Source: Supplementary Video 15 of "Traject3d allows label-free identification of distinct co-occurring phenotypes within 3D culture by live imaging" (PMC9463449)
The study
The authors plate single cells of the human prostate cancer line PC3 and its sublines on a thin layer of Matrigel, film them by phase contrast (10x, hourly, for days) as they form spheroids, and use software to group tracked objects by size, shape and movement into lettered states, and by sequence of states into numbered trajectories.

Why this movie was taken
It is one of a series, one per trajectory; this is trajectory 15. Four panels, left to right: a motif in which letter height is the proportion of spheroids in each state, in successive time intervals; a PCA map of representative state outlines, with greyscale lines and circles for the proportion changing or keeping state; a phase image of one computationally chosen representative spheroid, its outline coloured by state; and a plot of Area, Displacement and DistanceTraveled against frame number. No fluorescent marker. The printed clock runs from 1 to 96 h, about 1 h per frame. No scale bar; the subline or treatment of the spheroid shown is not stated.

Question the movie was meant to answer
How do the state, size and movement of spheroids in this group behave over time?

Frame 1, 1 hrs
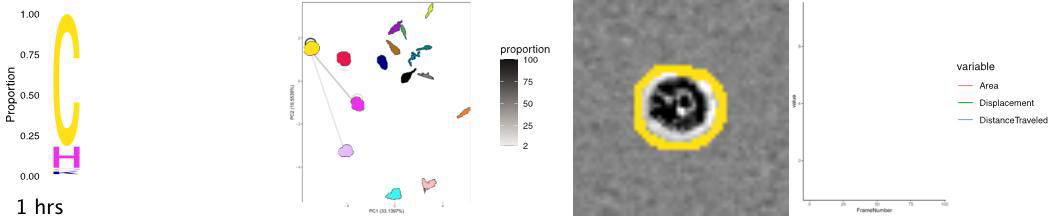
PC3 cells, a metastatic human prostate cancer line, are starting a 3D culture on Matrigel, a basement-membrane gel rich in laminin and collagen IV. In such cultures, cells generally grip the matrix through integrins. A single cell can divide into a cluster held together by cell–cell adhesion, and clusters can also enlarge by meeting and fusing. Rounding reflects cortical tension and cohesion winning over matrix adhesion, whereas protrusion and traction on the gel favour elongated, motile shapes. The experiment asks how spheroids in this trajectory balance these tendencies as they grow, change state and move over days.

At 1 h the representative object is compact and nearly circular, with no protrusions, so it is probably a rounded cell or very small cluster that has not spread on the gel. Its bright phase rim fits a thick, rounded body. The ring and dark patches inside could be a nucleus, vacuoles or overlapping cells; phase contrast at this resolution cannot tell. The rest of the group is similar: roughly four-fifths are in round state C, with most of the remainder in H, also a compact outline on the map. The size and movement plot is still empty, so growth and migration cannot be judged yet.

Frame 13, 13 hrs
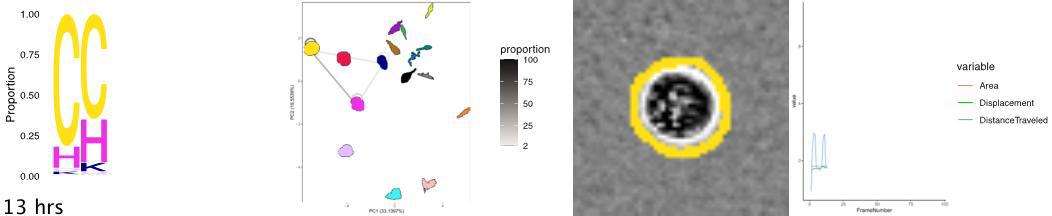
The spheroid stays rounded through its first half day and enlarges modestly. It keeps a bright, smooth rim and state C throughout, with no lasting protrusion, so cortical tension and cohesion probably still outweigh spreading on the Matrigel. Its dark interior widens by a little over a tenth, and the plotted Area barely rises. The single ring-like feature is last clear at 7 h, when the body is briefly oval; from 8 h many small patches replace it. Division or cells rearranging could do this, but so could rotation or a focus change, and no cleavage furrow is visible.

DistanceTraveled peaks twice, near 3–4 h and 10–11 h, while Displacement stays flat. The plots for five other trajectories in this study peak at the same hours, so a shift of the whole plate or stage explains these better than movement of the spheroids on the gel.

The group is diversifying: C falls to just under two-thirds, H roughly doubles to over a quarter, and K gains a small share. Some spheroids are therefore leaving the roundest state, probably through growth or slight shape change.

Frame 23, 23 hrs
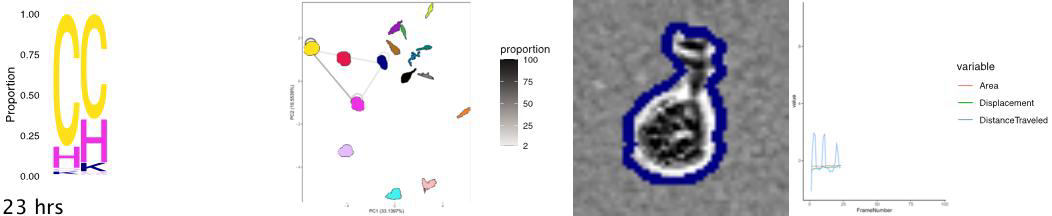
The spheroid breaks its symmetry twice, pushing out at 21 h, pulling back by 22 h and pushing out again by 23 h. The change builds up first: from 14 to 20 h the smooth rim becomes uneven, with notches, small bulges and dark spots that come and go, probably blebs or short protrusions testing the Matrigel. At 21 h a broad lobe extends from the body and the state switches from C to K. One hour later the lobe has been drawn in, leaving a rounded body with one uneven corner, and the state is C again. At 23 h a thin neck ending in a knob projects in a different direction, and the state is K. A cell crawling outward, or a long process pulling on the gel through integrins and actomyosin, would fit, and the retraction at 22 h shows that contraction or cohesion can still win. The main body stays rounded, so cohesion is lost only locally. No neighbour lies in the clear gel around the spheroid at 20–22 h, so a cell arriving from outside is less likely, though hourly frames cannot exclude it.

DistanceTraveled peaks at 20 h, but plots for other trajectories do the same at that hour, so this is probably a plate or stage shift and not linked to the outgrowth. Plotted Area stays nearly flat although the outline clearly enlarges; the curves may summarise the group. The motif has not advanced.

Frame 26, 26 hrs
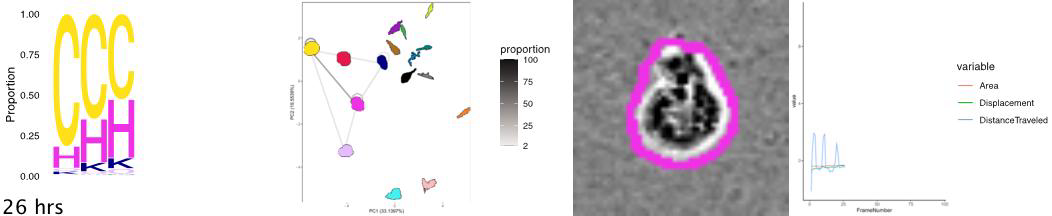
The spheroid briefly reorganises into two joined bodies, then pulls itself back together, so its outgrowth does not become an escape. By 24 h the thin neck and knob have become a large, irregular lobe, while the original body is smaller and rounder. That exchange suggests cells or cytoplasm moved from body to lobe, and weakens, without excluding, the idea of a neighbour arriving. The lobe has a thinner, less even bright edge than the body, so it is probably flatter and spread on the gel. At 25 h the two parts press together along a broader junction, and by 26 h they form one pear-shaped mass with a small remaining cap, changing from K to H. Cell–cell adhesion and actomyosin contraction probably drive this compaction. Division could have produced two partners, but no chromosomes or clear furrow sequence are visible.

DistanceTraveled stays near baseline, so no new migration burst appears in the plot. In the group's third interval, C falls to about half and H rises above a third. Map links now join a larger, lobed state to both C and H; the link with C was also present in the first interval, but the one with H is new. Leaving the round form is therefore a wider trend.

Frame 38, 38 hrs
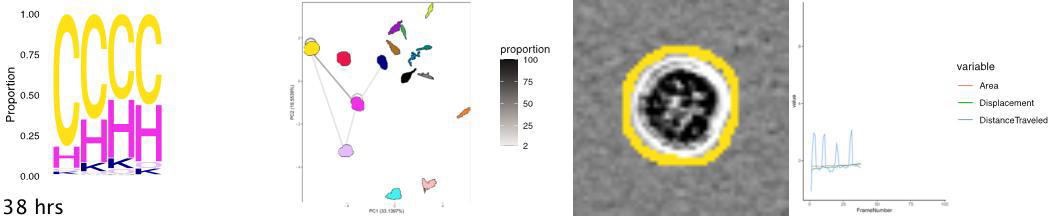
The spheroid finishes its compaction within two hours and then holds a round shape, so the outgrowth was a reversible excursion. By 27 h the pear-shaped mass is already back in state C, by 28 h it is one rounded body with no separate cap, and it stays in C every hour to 38 h. Once merged it is only about 15% larger in outline area than before the outgrowth at 20 h, which eight hours of its usual steady growth would give. Fusion with a similar-sized neighbour should have added a larger step, so the lobe was probably the spheroid's own material.

A small ragged bulge with dark spots appears on one side at 29 h and is gone at 30 h, and slight ovals and flattened sides come and go. Cell–cell adhesion and cortical actomyosin tension are probably again outweighing traction on the Matrigel. The interior pattern keeps changing, which could be cells rearranging, rotation or focus drift; cell boundaries and divisions cannot be resolved.

Plotted Area creeps up only slightly. DistanceTraveled peaks again near 31 h while the spheroid is round, and other trajectories peak at the same hour, so a plate or stage shift is likely.

In the group's fourth interval, C holds at just over half and H at about a third, so the drift away from roundness has paused.

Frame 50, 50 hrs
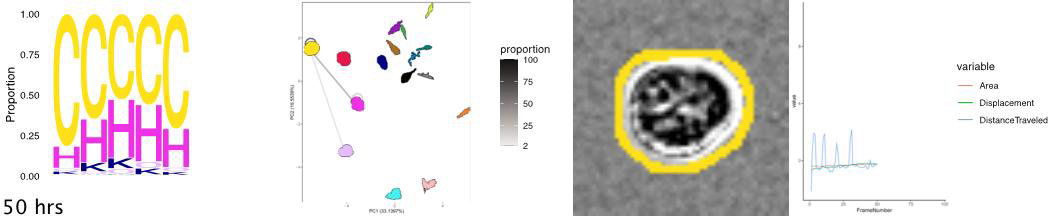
The spheroid keeps its rounded architecture for another 12 h while steadily enlarging, as expected if the cells gain volume or number without losing cohesion. It is in state C every hour, and its dark interior widens by roughly a fifth, although the body alternates between round and slightly oval and is oval again at 50 h. At 41 h long bright streaks already branch across the interior, and similar streaks return several times, clearly at 48 h. These could be clefts between packed cells, but rotation or focus could produce them too, and divisions remain unresolved. Cortical tension and adhesion probably restore the smooth rim after each small distortion.

DistanceTraveled stays near baseline apart from a very small bump near 45 h that some other trajectories share, and Displacement stays flat, so no migration is evident.

In the group's fifth interval, C recovers to about 70%, H falls to about a quarter, and the map link to K disappears. The earlier drift from roundness was therefore temporary for the group too, though these proportions cannot show whether the same spheroids returned.

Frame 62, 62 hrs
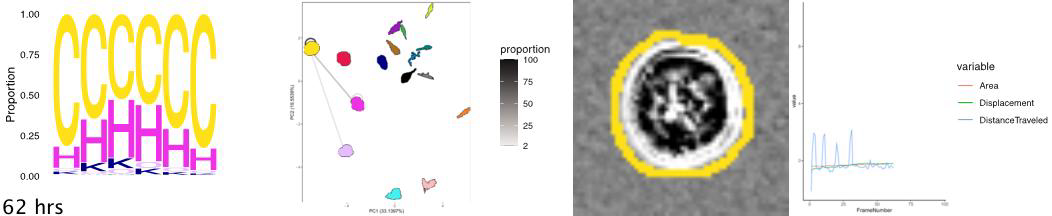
The spheroid keeps growing as a cohesive body, and its interior now looks more clearly multicellular. Bright lines separate dark domains: they radiate from the centre at 56 h, and at 58 h they branch around a rounded dark block near the edge. Clefts between packed cells would explain this better than texture within one large cell, which strengthens my earlier guess. The pattern is redrawn every hour, so cells may be shifting, but rotation or focus could do the same; no division or lumen can be identified.

The spheroid stays in C throughout. It is skewed at 58–59 h and has a small shoulder at 60 h, but is round again by 62 h, so cohesion and cortical tension probably still absorb local pushes. The outline ends about a tenth wider, a pace close to the previous twelve hours, while plotted Area is nearly flat and DistanceTraveled shows no new spike.

In the group's sixth interval, C rises to just over 80% and H falls to about 13%, continuing the return to roundness.

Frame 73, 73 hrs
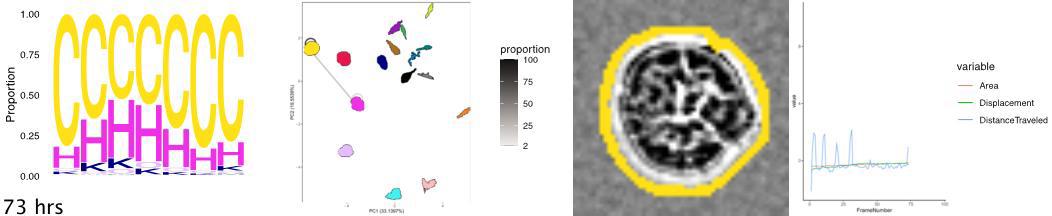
The spheroid grows at its earlier steady pace to 72 h, then broadens abruptly within one hour while staying cohesive. Its dark interior widens by about an eighth from 62 to 72 h and by a similar proportion again at 73 h, when the bright rim thins and a blunt bulge appears on one side. The slow part fits proliferation or cell enlargement. The sudden part is too fast for that, so the cell mass probably flattened or one cell or group pushed outward at the bulge; a focus change could also contribute.

Its multicellular structure becomes clearest here. Bright branches spread from the centre at 68 and 71 h and, by 73 h, join lines reaching the rim, marking off wedge-like domains. Clefts between packed cells remain the best explanation; no division is resolved. An indentation at 64 h is gone by 65 h, and the spheroid is in C every hour, so cohesion and cortical tension probably still restore its form.

DistanceTraveled rises at 73 h, but several other trajectories rise at the same hour, so a plate or stage shift is likelier than movement caused by the bulge.

In the group's seventh interval, C slips to just under 80%, H holds near 15% and K regains a few percent, so the return to roundness has levelled off.

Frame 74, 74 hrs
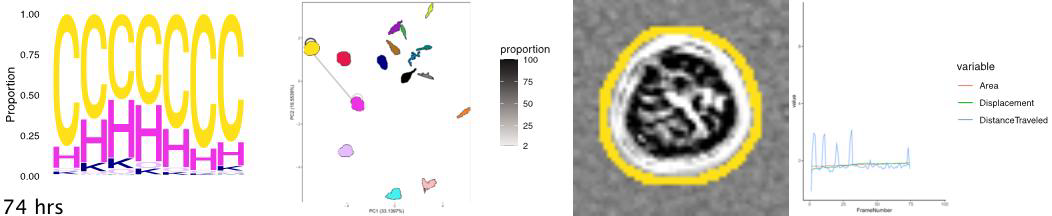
The spheroid pulls its bulge back within an hour and becomes nearly circular again, so the outward push at 73 h was another reversible excursion rather than the start of invasion. The dark interior narrows by roughly an eighth, almost to its width at 72 h, while the bright rim thickens into a smooth, continuous band and the outline shrinks only slightly. Cells are unlikely to gain and lose that much volume in two hours. More probably, actomyosin contraction and cell–cell adhesion drew a flattened mass into a taller, rounder one, although a focus change could also thin and then thicken the rim.

Inside, the branching lines are replaced by one broad diagonal bright band that no longer reaches the rim, which fits clefts closing or shifting as cells repack, or rotation. DistanceTraveled drops straight back to baseline, as expected of a brief shift of plate or stage rather than migration. The spheroid stays in C, and the group motif has not advanced.

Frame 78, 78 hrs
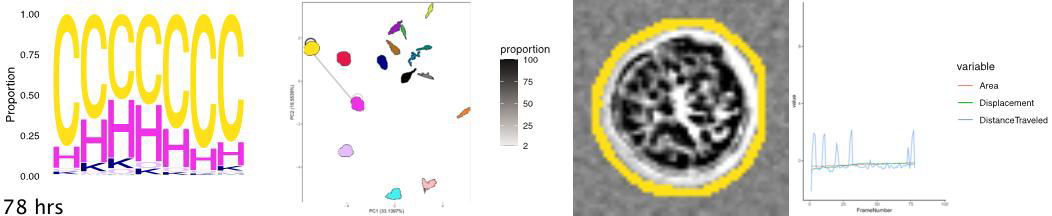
The spheroid stays compact and in state C while its internal packing is redrawn hourly, so its cells are probably shifting against one another inside a cohesive shell. At 75 h, bright branches again divide it into wedge-like and rounded domains, with one reaching the rim, so any closing of clefts at 74 h was brief. A bright, branched centre persists in changing shapes to 78 h. Clefts meeting between packed cells would explain it; an early lumen is possible, but no stable cavity with a defined border appears, and rotation or focus could also redraw the pattern.

The dark interior widens gradually, by nearly a tenth, from 74 to 77 h, then by about another tenth in the single hour to 78 h as the rim thins on one side. The slow widening fits growth or progressive spreading. The last step resembles 73 h, so flattening or focus again seems likelier than an hour's growth.

DistanceTraveled climbs at 76–77 h to match its early peaks, while Displacement stays flat. Other trajectories peak at the same hour, so this is probably a plate or stage shift. The group motif has not advanced.

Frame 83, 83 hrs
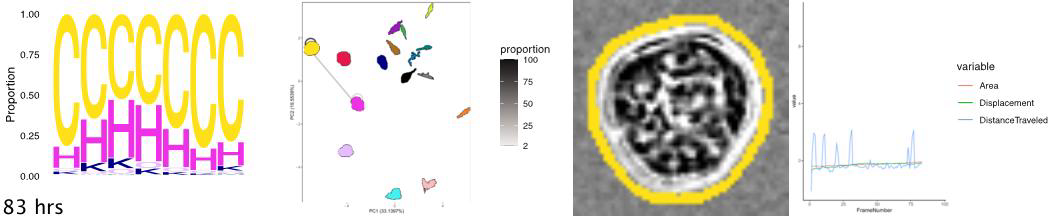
The spheroid broadens steadily while its cells keep repacking inside a cohesive shell. The extra width gained at 78 h is partly lost at 79 h, which fits flattening or focus, but from 80 to 83 h the dark interior widens again by about a tenth and the outline with it. By 83 h the interior is about a quarter wider than at 72 h, a somewhat faster rise than in the previous ten hours, and the bright rim is as thick as before. Proliferation or cell enlargement probably contributes, perhaps with some spreading on the gel; the film cannot show height.

At 79 h the clefts are sharpest: one runs from the rim to a central junction and separates a few wedge-like domains, probably single cells or small groups. By 80 h the junction is a three-armed branch, by 81 h it lies off-centre among many small patches, and at 83 h thinner lines frame a blocky domain. Cells shifting against one another would fit, but rotation or focus could swap the view just as quickly, and the hourly redrawing argues further against a stable lumen.

At 83 h one side is flattened, so contractile tension may be uneven around the surface. No protrusion forms, and the spheroid stays in C. DistanceTraveled returns to baseline, and the group motif has not advanced.

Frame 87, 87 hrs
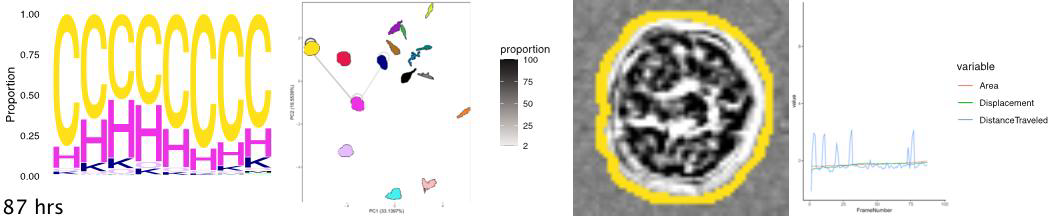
The spheroid shows its multicellular architecture most clearly yet. At 86 h one rounded domain sits in the middle, encircled by bright clefts, with spokes running toward the rim between roughly half a dozen outer domains. Cells packed around a central cell or small group would explain this, and the dark, textured core argues against an open lumen in this view. The arrangement is brief. A branched cleft at 84 h becomes a bright, off-centre junction at 85 h, and by 87 h the ring has given way to a broad band between two long clefts. Cells repacking, rotation or focus could each redraw it.

The width barely changes from 83 to 86 h, so the recent broadening pauses. No protrusion forms. A shallow indentation at 87 h, when the body is slightly oval, leaves the spheroid in C, and DistanceTraveled stays near baseline, so cohesion still dominates.

In the group's eighth interval, C falls to about 70%, H rises to nearly a fifth, K reaches about 6% and the H–K map link returns, so some other spheroids are again leaving roundness.

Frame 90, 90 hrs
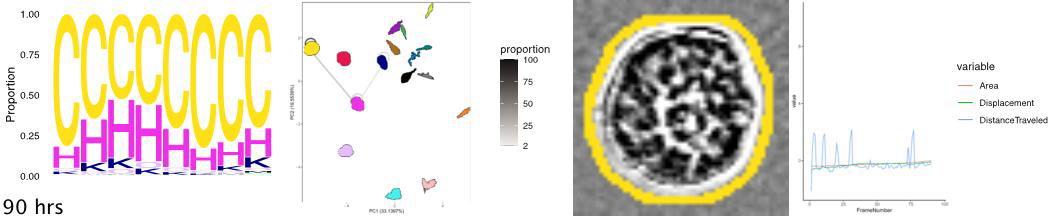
The spheroid holds its cohesive shell while its core again shows a central domain, so a cell or small group may persist there rather than form anew each time. At 88 h branching clefts reach the rim and set off two broad wedges along one side. By 89 h a bright, incomplete ring surrounds a dark central body, much like the arrangement at 86 h. That return within three hours makes rotation or focus a stronger explanation for some of the redrawing I attributed to repacking. By 90 h the clefts have broken into a finer mosaic around a small, bright-centred domain, which could be a vacuole, a tiny cavity or overlapping cells.

The dark interior narrows by only a few percent from 87 to 89 h, with no change in the rim, then widens by nearly a tenth by 90 h as the body becomes slightly oval. Slow rounding followed by relaxation or flattening would fit, as would focus. The indentation at 87 h is gone, and the spheroid stays in C with DistanceTraveled near baseline. The group motif has not advanced.

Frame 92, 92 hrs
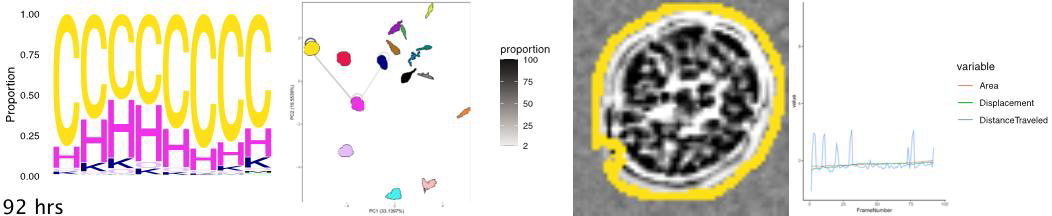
The spheroid remains a cohesive, multicellular body but is drawn into a slanted oval that has not yet relaxed. At 91 h the oval has a small step in one side of its dark interior. By 92 h the step has gone, yet the interior is still about a fifth longer than wide. Uneven cortical tension, or cells shifting within the shell, would explain this.

At 92 h the traced outline folds sharply inward at one point, where the bright rim is broken by a dark crack and small dark spots. The cell mass beneath is barely dented, so weak halo contrast misleading the tracing seems likelier than a cell leaving; a small bleb or local loosening is possible.

Inside, a broad cleft crosses the middle at 91 h, and by 92 h bright clefts partly surround a cluster of dark patches. That recalls the central domain at 86 and 89 h, though its identity cannot be followed.

DistanceTraveled starts to rise at 92 h, to about half its earlier peaks. At least two other trajectories rise at the same time, so a plate or stage shift is likely. The spheroid stays in C, and the group motif has not advanced.

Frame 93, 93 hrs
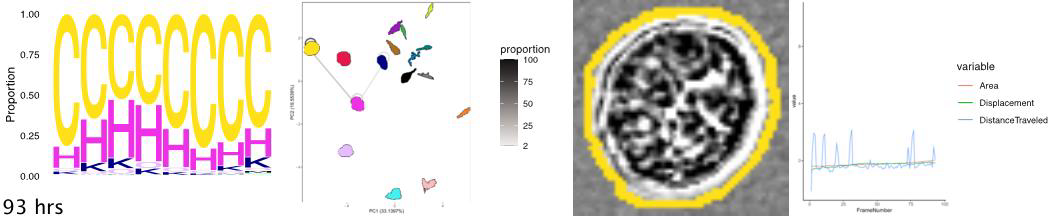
The spheroid closes the apparent gap in its surface within an hour, so the inward fold at 92 h was probably a tracing error or a very brief loosening rather than a cell leaving. At 93 h the rim is continuous there, the outline has only a slight step nearby, and no detached cell or protrusion lies beside it.

The body also becomes a little less oval, so tension is evening out, and its dark interior widens by only a few percent. Inside, the patchy cluster gives way to a branching cleft system: a central line meets arms that open toward one side, setting off a wedge and several rounded domains, probably single cells or small groups. Repacking could produce this, as could rotation or focus.

DistanceTraveled appears to fall back after a peak about half the earlier height, so no sustained migration follows. The spheroid stays in C, and the group motif has not advanced.

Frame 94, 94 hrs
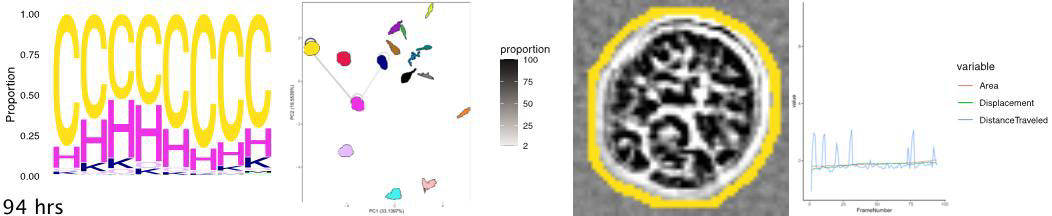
The spheroid keeps its width while its oval shape eases a little, and individual cells may now be showing within it. Toward one edge, a rounded domain with a dark border and paler centre is framed on several sides by bright clefts, and a smaller domain of similar build lies beside it. A rounded cell with its nucleus or a vacuole inside would fit. A cell rounding up to divide is possible, but no chromosomes or furrow can be seen. At 93 h the same region held only patches and branching lines, so repacking, rotation or focus brought these domains into view.

The dark interior is as wide as at 93 h, and the rim is about as thick, so the redrawn interior did not come with a contraction of the whole body. Tension is probably only evening out around the surface.

The spheroid stays in C with DistanceTraveled near baseline, and the group motif has not advanced.

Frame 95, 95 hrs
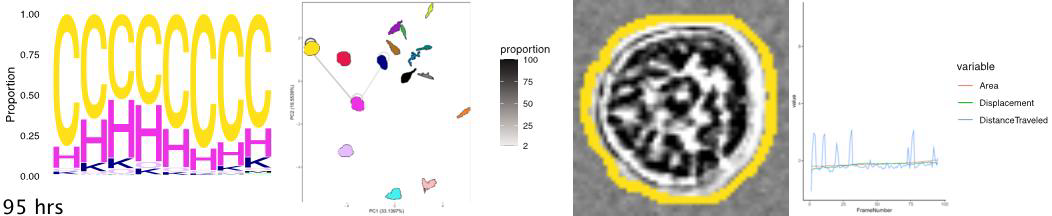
The spheroid contracts slightly into a rounder form while its interior is redrawn again, so the cell-like domains seen at 94 h cannot be followed as individuals. The large rounded domain near one edge is gone. A smaller dark-bordered domain with a small bright spot now lies near the centre, with broad clefts along part of its border. Moving a whole cell that far in an hour would require fast repacking, so rotation, or focus revealing a different cell, is at least as likely. No paired daughters replace the earlier domain, so this frame adds no support for the division I raised as possible.

The dark interior narrows by about a twentieth and is now almost as wide as it is long, although one lower flank is flattened. That fits cortical tension drawing in the oval body, or a small change of focus, rather than lost cells. No protrusion forms, the spheroid stays in C with DistanceTraveled near baseline, and the group motif has not advanced.

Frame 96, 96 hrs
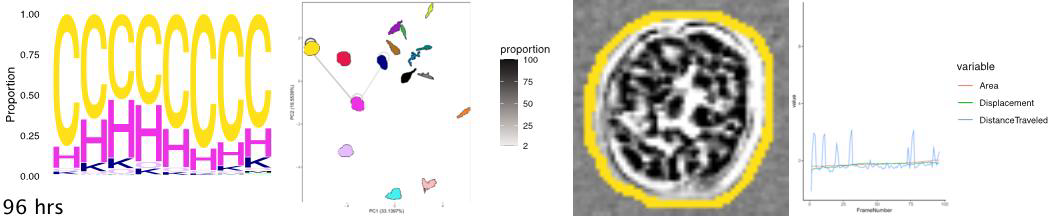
The spheroid ends the four days as a cohesive, rounded body in state C. It turns slightly oval again as its width holds nearly steady, so cortical tension or cell packing is still shifting from hour to hour. Inside, the small domain with a bright spot gives way to a broad branched cleft between two dark, rounded domains, probably cells or small groups. The cleft's irregular arms do not form a lumen with a defined border, and repacking, rotation or focus could each have exposed it.

DistanceTraveled turns up in the last hour to less than half its highest peaks. At least two other trajectories also turn up at the end, so this is probably shared plate or stage movement, and the film stops before any migration could be judged. The group motif is unchanged, with C still near 70%. Over the movie, this trajectory therefore looks like sustained enlargement with mostly retained roundness, brief detours through K or H, and little change in Displacement. Cohesion and cortical tension probably outweigh invasion into the Matrigel, but the movie measures neither directly.

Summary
PC3 cells on Matrigel can balance cohesion and cortical tension, which round a cluster, against matrix adhesion and traction, which extend it. This spheroid began as a compact, round body in state C at 1 h and stayed smooth until 13 h; from 14 h its rim became uneven. It then pushed out twice: a lobe at 21 h (K) was withdrawn by 22 h (C), and a neck and knob at 23 h (K) grew into two joined bodies at 24–25 h. These merged through H at 26 h, were back in C by 27 h and formed one rounded body by 28 h. Contraction and cell–cell adhesion probably drove both recoveries.

The spheroid then stayed in C every hour to 96 h. Its outline more than doubled in width over the movie, about sixfold in area, at a fairly steady 2% of area per hour and slightly faster at 72–83 h. Proliferation is therefore likely, although no division was resolved and height is unknown. From 41 h bright streaks suggested clefts, and from about 56 h they marked a multicellular interior, clearest at 86 h. Later bulges and skews were mild and temporary, and no lasting protrusion formed.

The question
The movie answers partly. State is clearest: C always dominates the group, falling from about 80% at first to near half in the third and fourth intervals, recovering above 80% in the sixth, then ending near 70% as H and K return. The example's detour at 21–26 h and its long stay in C fit this. Size rises: the example's outline enlarges throughout, yet plotted Area rises only slightly, probably because the curves are scaled, since the axis runs through zero to negative values, and may be averaged. On the same axis, Area and Displacement end higher in four trajectories that move into K or other non-round states, so this group is comparatively small and stationary. Movement is therefore limited. The brief DistanceTraveled peaks near 3, 11, 20, 31, 73, 77 and 92 h are not evidence of migration: most recur at the same hours in all five other trajectories examined, including one whose example barely changes, so plate or stage shifts probably cause them. Four days may also be too short to see invasion: in another Matrigel study, PC-3 spheroids were round at day 9 and invasive by day 13 [PMC2862707].

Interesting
1. The outgrowth at 21–26 h reversed, after an earlier lobe had already been withdrawn within an hour. It could be a failed attempt to invade, a division, or fusion with a neighbour. Fusion is the least likely: no neighbour lay in the clear gel at 20–22 h, and the merged body was no larger than steady growth predicts. I am confident of the shape change but not its cause. Wider-field imaging with nuclear and membrane labels would separate these; ROCK or myosin inhibition would test whether contraction drives recovery.

2. A dark central domain ringed by clefts appears at 86 h and similarly at 89 h. It could be a persistent core cell or group, with rotation or focus changing the view. My confidence is low to moderate. Round PC-3 spheroids elsewhere often had a lumen or an internal cell mass [PMC2862707]. Light-sheet imaging of mosaic-labelled nuclei would distinguish rotation from repacking, and apical markers would test for a lumen.

3. The dark interior widens by about a tenth or more within an hour at 73 and 78 h and then narrows, wholly at 74 h and partly at 79 h, too fast for net growth. Flattening and contraction could explain it, but focus change is equally plausible, especially as both events fall within an hour of a shared DistanceTraveled peak. Frequent z-stacks would measure true volume and height, and a myosin reporter would show whether contraction accompanies the narrowing.

